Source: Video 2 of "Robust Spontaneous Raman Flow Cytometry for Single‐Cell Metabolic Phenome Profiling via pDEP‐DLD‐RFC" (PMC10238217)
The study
The authors build a microfluidic chip for recording a Raman spectrum from one flowing cell at a time, without labels. They test it with plastic beads, yeast, the microalga Haematococcus pluvialis, E. coli and human cancer cell lines. Transparent indium tin oxide electrodes, 30 µm wide with 50 µm spacing, lie on the floor of a quartz channel about 1 mm wide and 50 µm high. The electrodes slope symmetrically and meet along the middle. An alternating voltage makes a force (positive dielectrophoresis) that acts on cells; a relay can interrupt it.

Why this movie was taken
It is part of the description of how the chip handles single cells. It is a single greyscale view of the channel and electrodes; no fluorescent marker is mentioned. The green dot, arrow and word "Laser" mark the Raman laser spot. The cell type, voltage settings, frame interval and playback speed for this movie are not stated, and no clock or scale bar is printed.

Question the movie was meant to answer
How do cells move along the electrode array, and how do they behave at the laser spot?

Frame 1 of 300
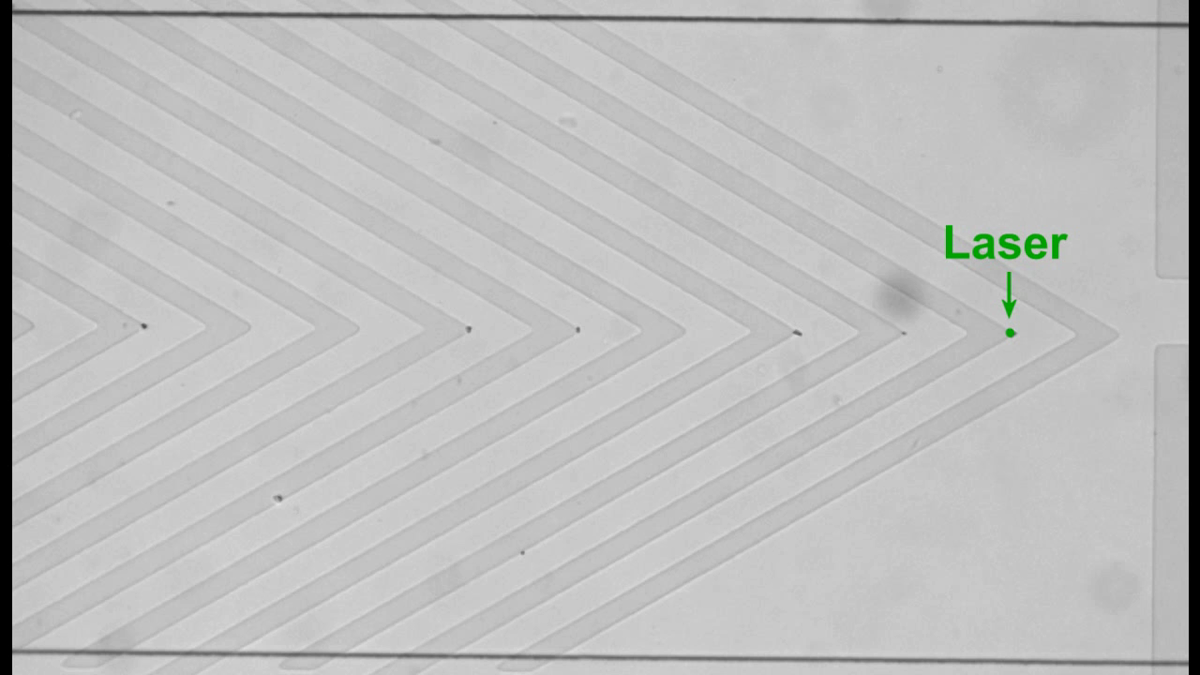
The chip uses each cell's own electrical polarisability as a handle. In an alternating field, ions and charges shift along the membrane and through the cytoplasm, and a cell that polarises more than its medium is pulled toward the strongest field, usually at electrode edges. This positive dielectrophoresis works against the drag of the flow. On a sloping edge, drag should slide a held cell along the electrode to the midline, where the tip can hold it until drag wins or the relay cuts the voltage. The movie tests whether cells travel this way and pause at the laser long enough for a Raman spectrum, which reports their chemical makeup.

Cells already appear to be focused: five small dark bodies, probably cells, lie on the midline, each at the pointed end of an electrode. Two more sit along the lower arms, either on their way inward or stuck to the floor. Most are separate, though the elongated one two tips before the laser could be a pair. A dark edge shows beside the laser marker at the second-to-last tip, so a sixth cell may be held there, mostly hidden by the marker. Flow probably runs toward the tips; one frame cannot show whether these cells are held or moving.

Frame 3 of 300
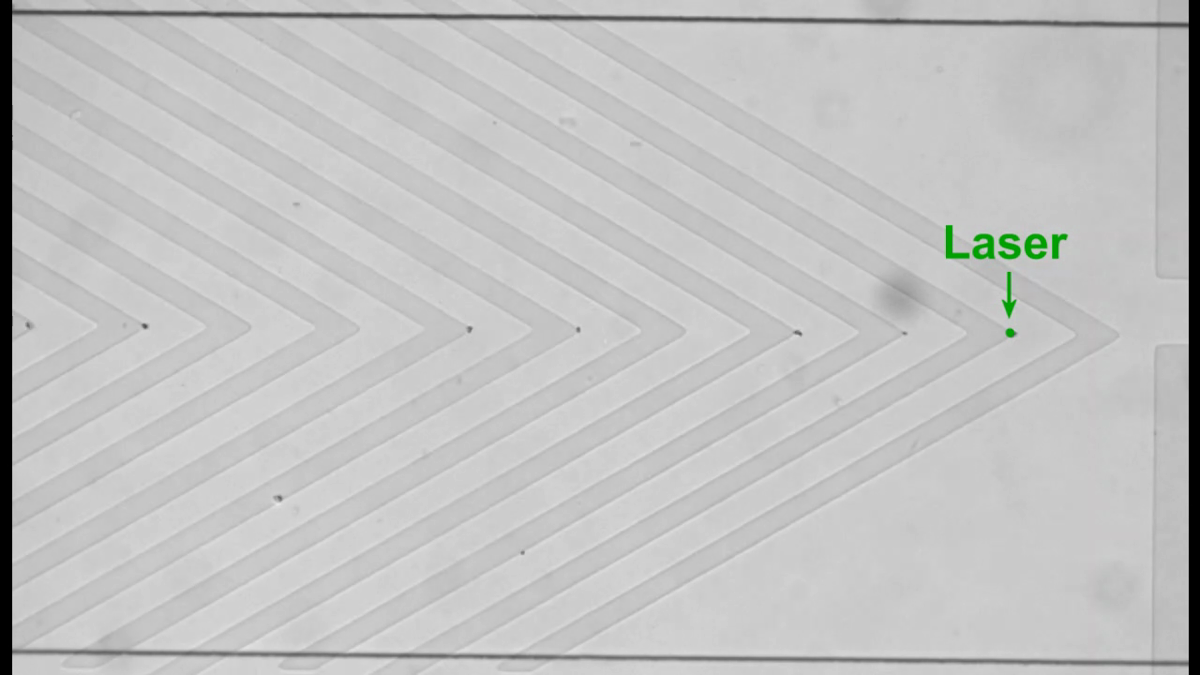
Holding and flow are now visible as separate behaviours. All five midline cells keep their places at the electrode tips, as expected if positive dielectrophoresis balances drag there, though adhesion to the floor would look the same until the voltage is cut. Meanwhile, two fainter bodies above the midline cross electrodes on nearly straight paths toward the tips, one faster than the other, confirming the flow direction. They probably ride higher in the channel, where the field from the floor electrodes is weak and the flow faster, or they are poorly polarisable debris.

A new cell has appeared at the most upstream tip in view; whether it is being caught or just passing is not yet clear. The two bodies on the lower arms have not moved, so they are more likely stuck than sliding inward. The dark edge beside the laser marker is also unchanged, which supports a cell being held there.

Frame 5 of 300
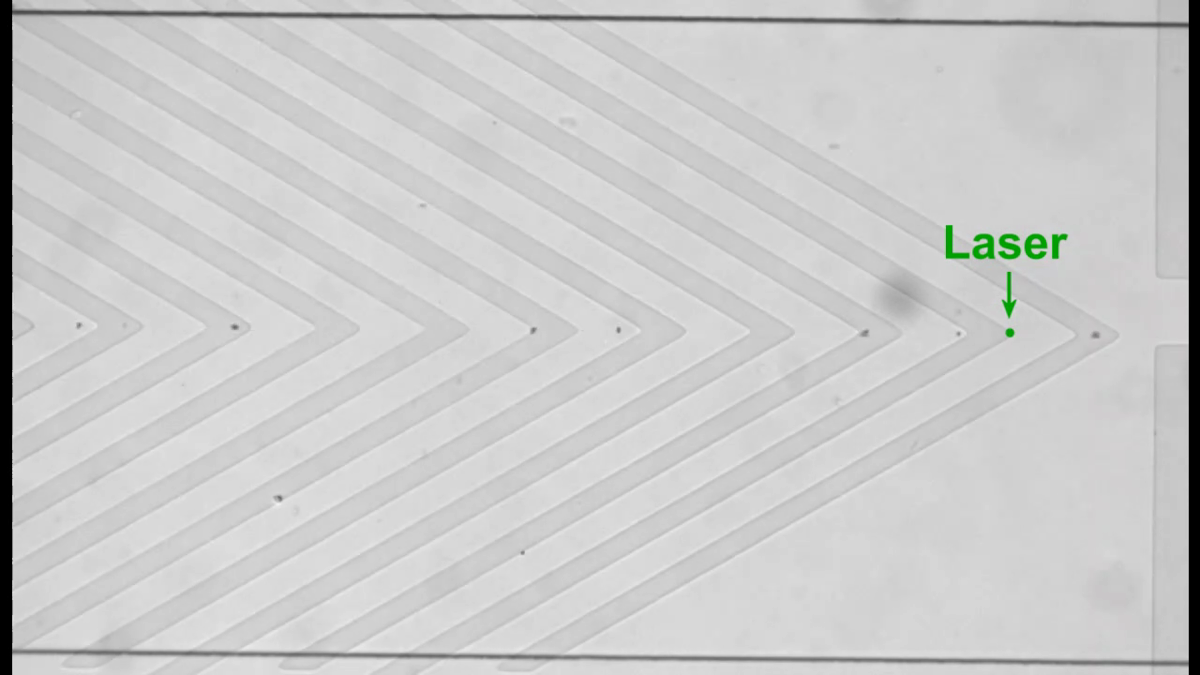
The held cells have been let go together, probably because the relay cut the voltage and left drag unopposed. Every midline cell leaves its tip in the same interval and moves downstream, while the bodies above the midline keep a steady pace, so a flow surge is unlikely. The shared release argues against adhesion for these cells and supports positive dielectrophoresis as what held them. The two bodies on the lower arms stay put, so they are probably stuck to the floor.

A cell was indeed held at the laser: it emerges past the marker and is now over the last electrode, leaving the spot to the smaller cell approaching from the previous tip. The first step after release is the shorter one, as expected if the voltage dropped partway through it; bodies this small reach the speed of their drag almost at once. Each cell then covers between a fifth and a half of a tip spacing per frame, still slower than the bodies off the midline, as expected near the floor, where flow is slowest. The unequal advances probably reflect differences in size or height. Whether the next tips recapture them is not yet visible.

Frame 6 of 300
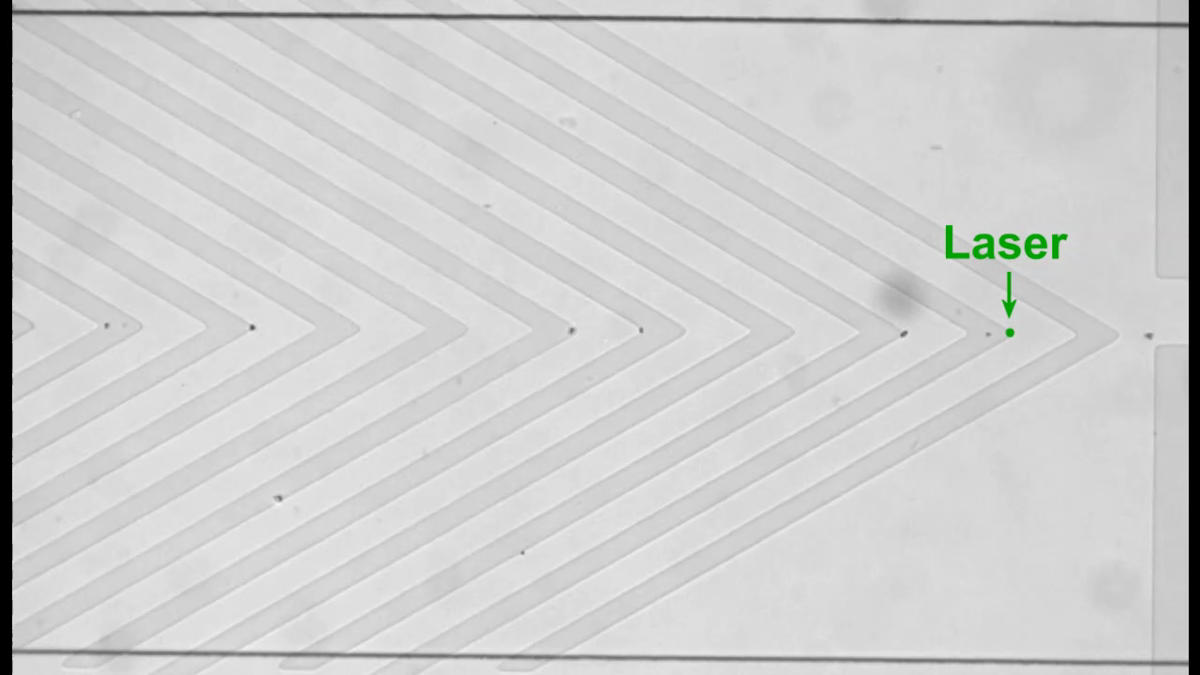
The released cells are still moving downstream, and the first sign of recapture appears at the next tip. The second most upstream cell had nearly crossed one electrode spacing by the previous frame, among the farthest of the group. Now it takes the shortest step and sits on the tip, while the off-midline bodies keep moving fast, so flow did not stall. Positive dielectrophoresis probably caught it at the tip, implying the relay has restored the voltage. The elongated cell has also just reached its next tip, tilted parallel to the adjoining electrode edge. This fits capture or field alignment, but it could simply be passing.

The slower cells are still between tips or over electrodes, so recapture is not synchronous; each depends on reaching the next strong field. The small cell is just short of the laser, next in line for measurement. The previously held one has passed the last electrode and moves freely toward the downstream gap.

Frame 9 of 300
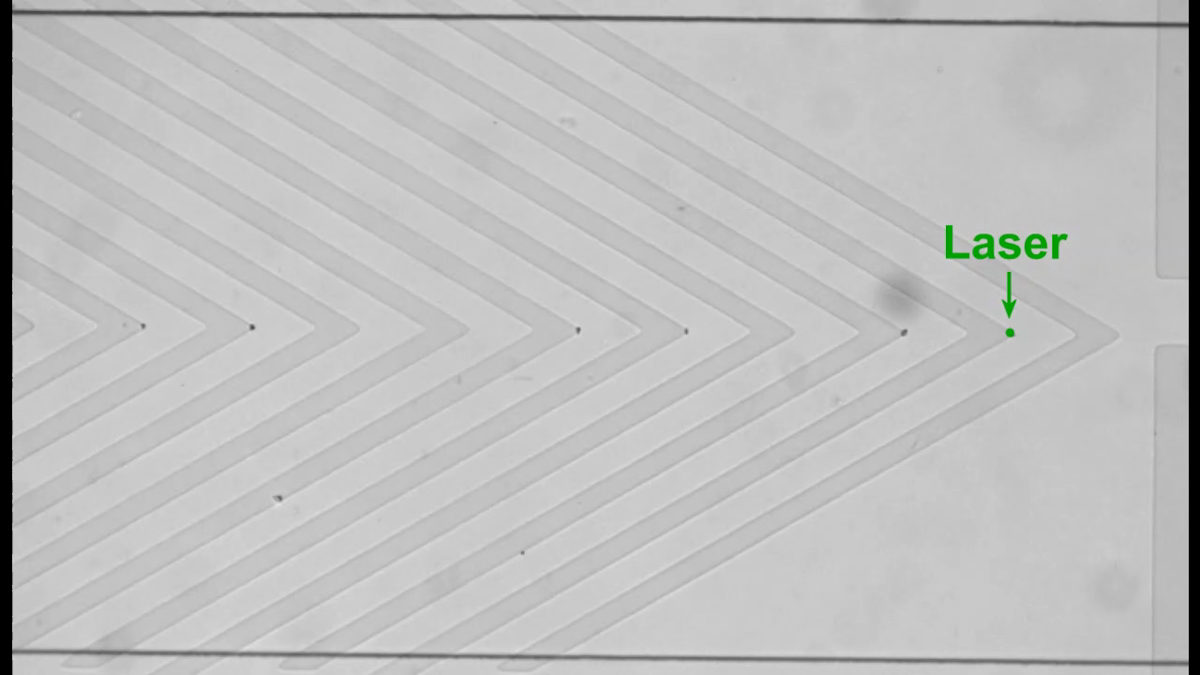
The cells have completed one hold-and-release cycle, each stopping at the next electrode tip. The lagging midline cells kept drifting until they reached a tip, stopped there one after another, and now sit still, while an off-midline body keeps crossing electrodes at a steady pace. Flow therefore did not stop, and restored voltage with positive dielectrophoresis balancing drag is the best explanation. The elongated cell has stayed on its tip, now looking more compact, so it was captured rather than passing.

Each cell advanced a single spacing, preserving order and the empty tips between cells. A brief release followed by recapture thus probably works like a ratchet, delivering cells to the laser without one overtaking another.

The small cell disappeared at the laser marker and no body has emerged downstream, though a freely drifting cell should have by now. It is probably held in the beam under the marker. The previously held cell has left through the downstream gap.

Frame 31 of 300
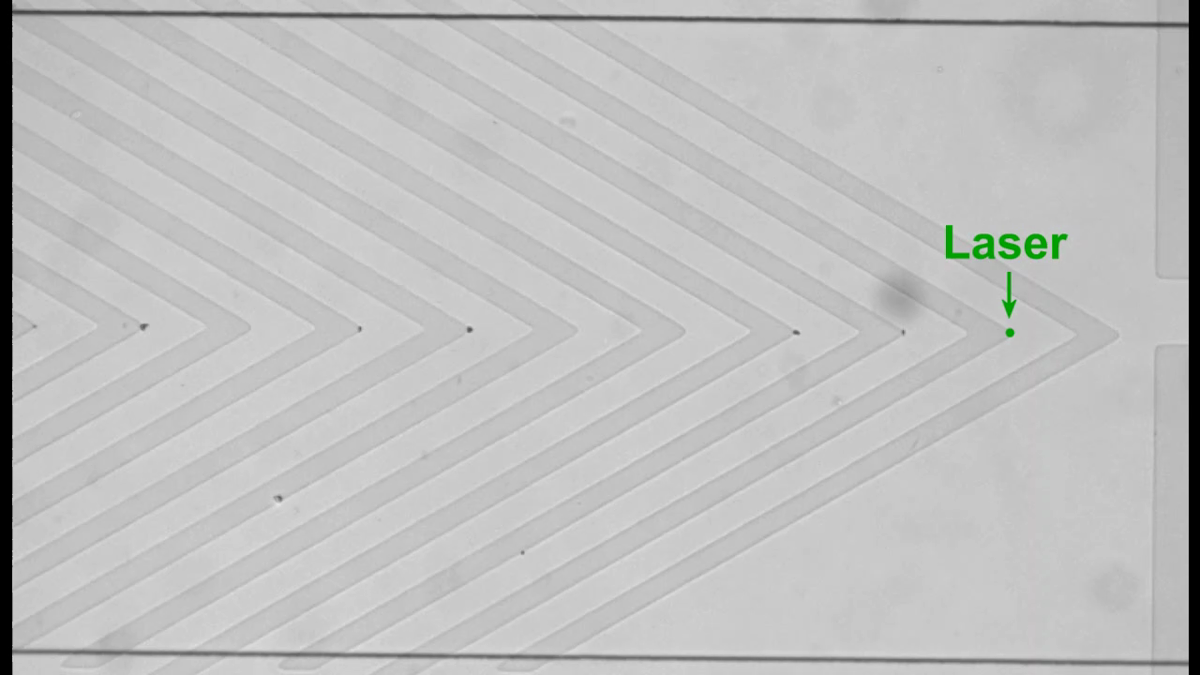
The ratchet has moved the line of cells two tips further, and the laser position now appears empty. The spacing pattern of cells and vacant tips has shifted intact. The small cell came out from under the laser marker at the first of these releases, confirming that it had been held; it then passed the final tip without stopping although upstream cells were already held again. The elongated cell stopped at the laser next, its dark body showing beside the marker, and left at the following release. The vacant tip behind it has now reached the beam, so gaps are conveyed as faithfully as cells. Fast drifters reach their tip early and are held for longer than they move, which leaves time for a spectrum, whereas slow ones spend about as long moving as held.

Upstream, the ratchet shows a limit. A large body caught at one tip came apart on release into two that travelled at different speeds, then met again at the next tip, where they sit as one irregular clump. Polarised cells often attract each other near electrodes [PMC4094478], and a tip's strong field can hold several, so order is kept but single occupancy is not guaranteed; this clump could give a mixed spectrum. A new small cell has been caught behind it. The two lower-arm bodies have still not moved, supporting adhesion.

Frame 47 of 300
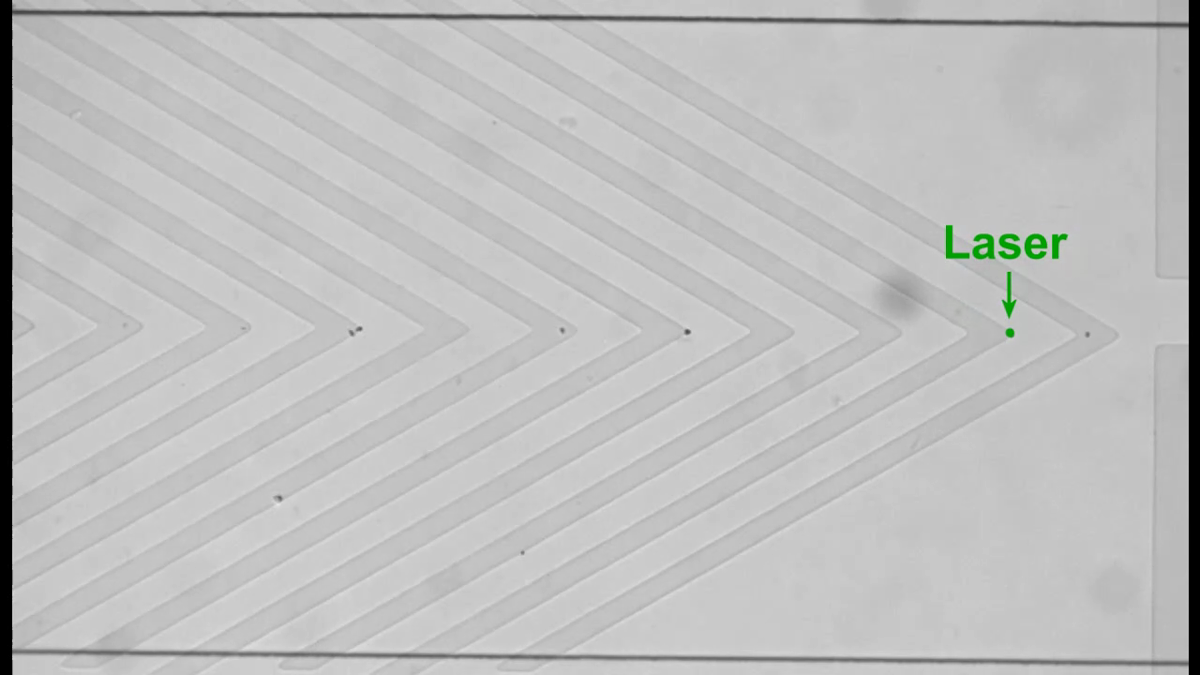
The ratchet carries the line of cells about two tips further, and this release shows why recapture matters. The small cell next in line at the last note was held at the laser: it stayed hidden under the marker through the hold, then emerged downstream on release. It drifts slowly and is still short of the final tip, while the cell behind it covered a full spacing and is now probably stopped under the marker. Larger or higher-riding cells probably reach faster flow above the floor. Left to drift, they would close these gaps, but capture at each tip restores the spacing. The large dark cell has already stopped at its tip while the one behind is still moving.

The upstream clump is two cells, lying side by side across the flow during the hold. On release they rotated, came apart and are now closing up again near the next tip. The field and tip geometry therefore probably bring them together, rather than firm adhesion.

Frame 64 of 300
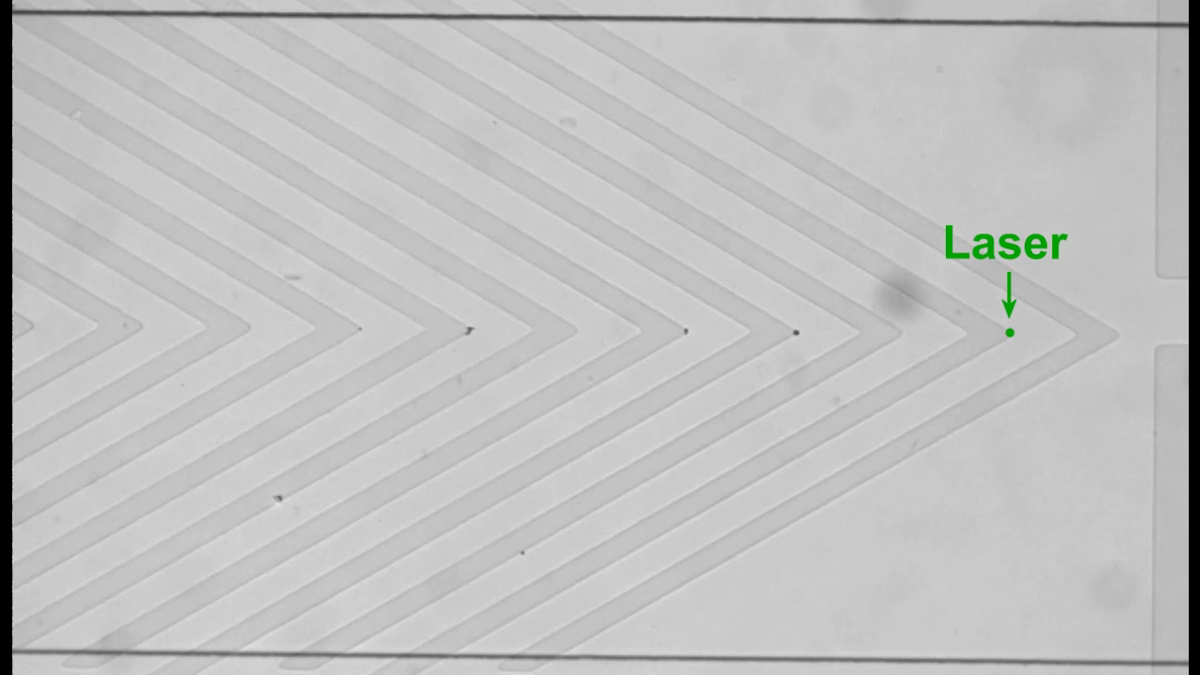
The ratchet has moved the line of cells forward by exactly one tip, and the laser now appears empty. Before this step, the small cell from the last measurement drifted past the final tip without being held, although the cells upstream were already stopped at theirs. Then, on release, another cell emerged from under the marker, confirming that the beam had been occupied during the hold. It slowed briefly just past the final tip, to about half its pace, then left through the downstream gap. The last electrode may hold cells weakly, perhaps because it has no downstream neighbour to shape the field.

Upstream, the large dark cell was caught first, the pair and the smallest cell next, and the slower single cell last. All four have since stayed at their tips, while a body off the midline races past, crossing more than one tip spacing per frame, so its streak shape is probably motion blur. Flow thus continues through the hold, as expected if positive dielectrophoresis balances drag near the floor.

The pair again sits as one irregular body, so it may reach the beam together. Two empty tips, including the one at the laser, lie ahead of the large cell. The faint body on the upstream electrode did not move on release and is probably stuck or a floor mark.

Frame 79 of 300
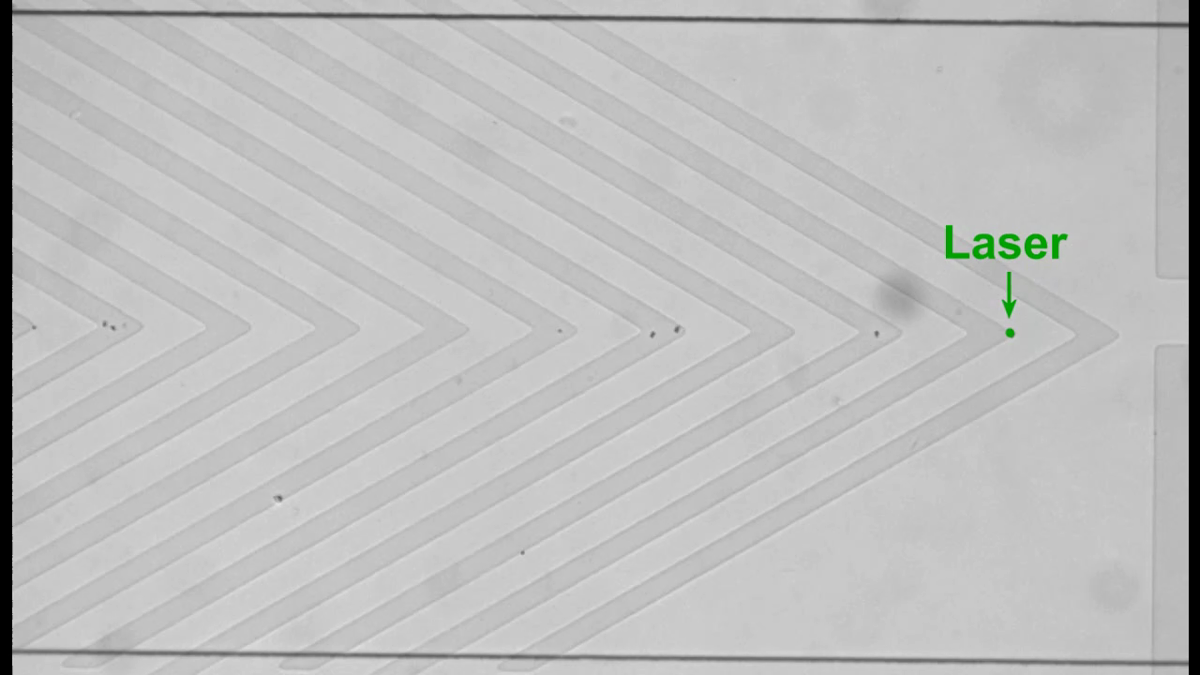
The ratchet has delivered the large cell to the laser. After one complete step and a hold, the cells were released again; the large cell moved fastest, reached the beam and disappeared behind the marker. Because nothing has emerged downstream, it is probably held there. The others are still finishing this step: the slower single cell and the smallest cell are just short of their tips.

The pair, a clump during the hold, has separated into two cells, the leader almost at the tip and its partner still behind. Their easy separation again argues against firm adhesion, and their unequal speeds probably reflect height or size. Recapture at the same tip would reunite them, so they could still share the beam.

A second pair formed in view at the most upstream tip. One cell was caught there first, a second drifted in about two frames later, and the two sat as one arc until this release parted them again. A tip that already holds a cell can therefore catch the next arrival, so sharing arises from cells arriving close together. Behind this pair, a small new cell has already stopped at its tip while others still drift, consistent with restored voltage catching each cell only on arrival.

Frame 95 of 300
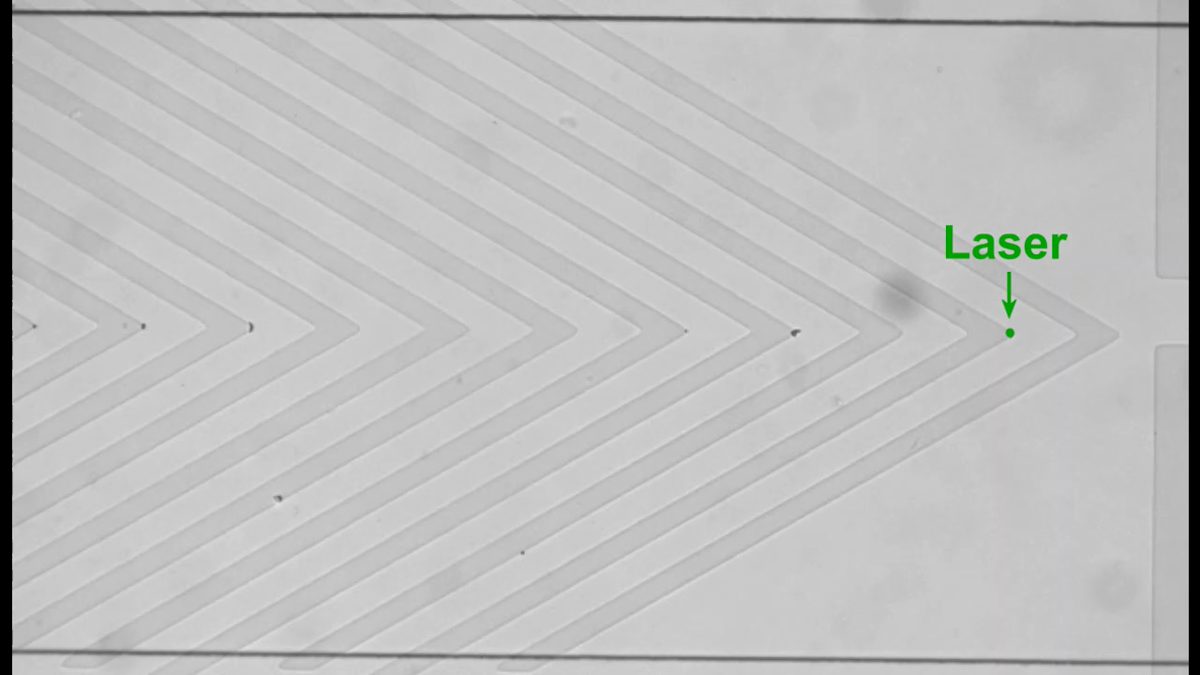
The ratchet has completed another single-tip step, and cells have exchanged places at the laser. The large cell emerged from under the marker on release, confirming that it had been held there, slowed briefly at the final tip and left through the gap. That pause again suggests weak capture by the last electrode. The slower single cell drifted into the beam position and has not emerged, so it is probably held for measurement.

Shared tips are becoming common. The leading pair closed up at its new tip before the smallest cell arrived behind it. The upstream pair drifted as two bodies, then merged into an arc curved around its tip, so the concentrated field probably packs them together. The small cell behind them gained a partner in the same way: during the hold a second cell drifted in and joined it at the tip. On release these two came apart, one ahead of the other, and became compact again at the next tip. Single cells thus turn into pairs wherever the next arrival comes before the tip is emptied. A new body has been caught upstream. One empty tip separates the leading pair from the laser.

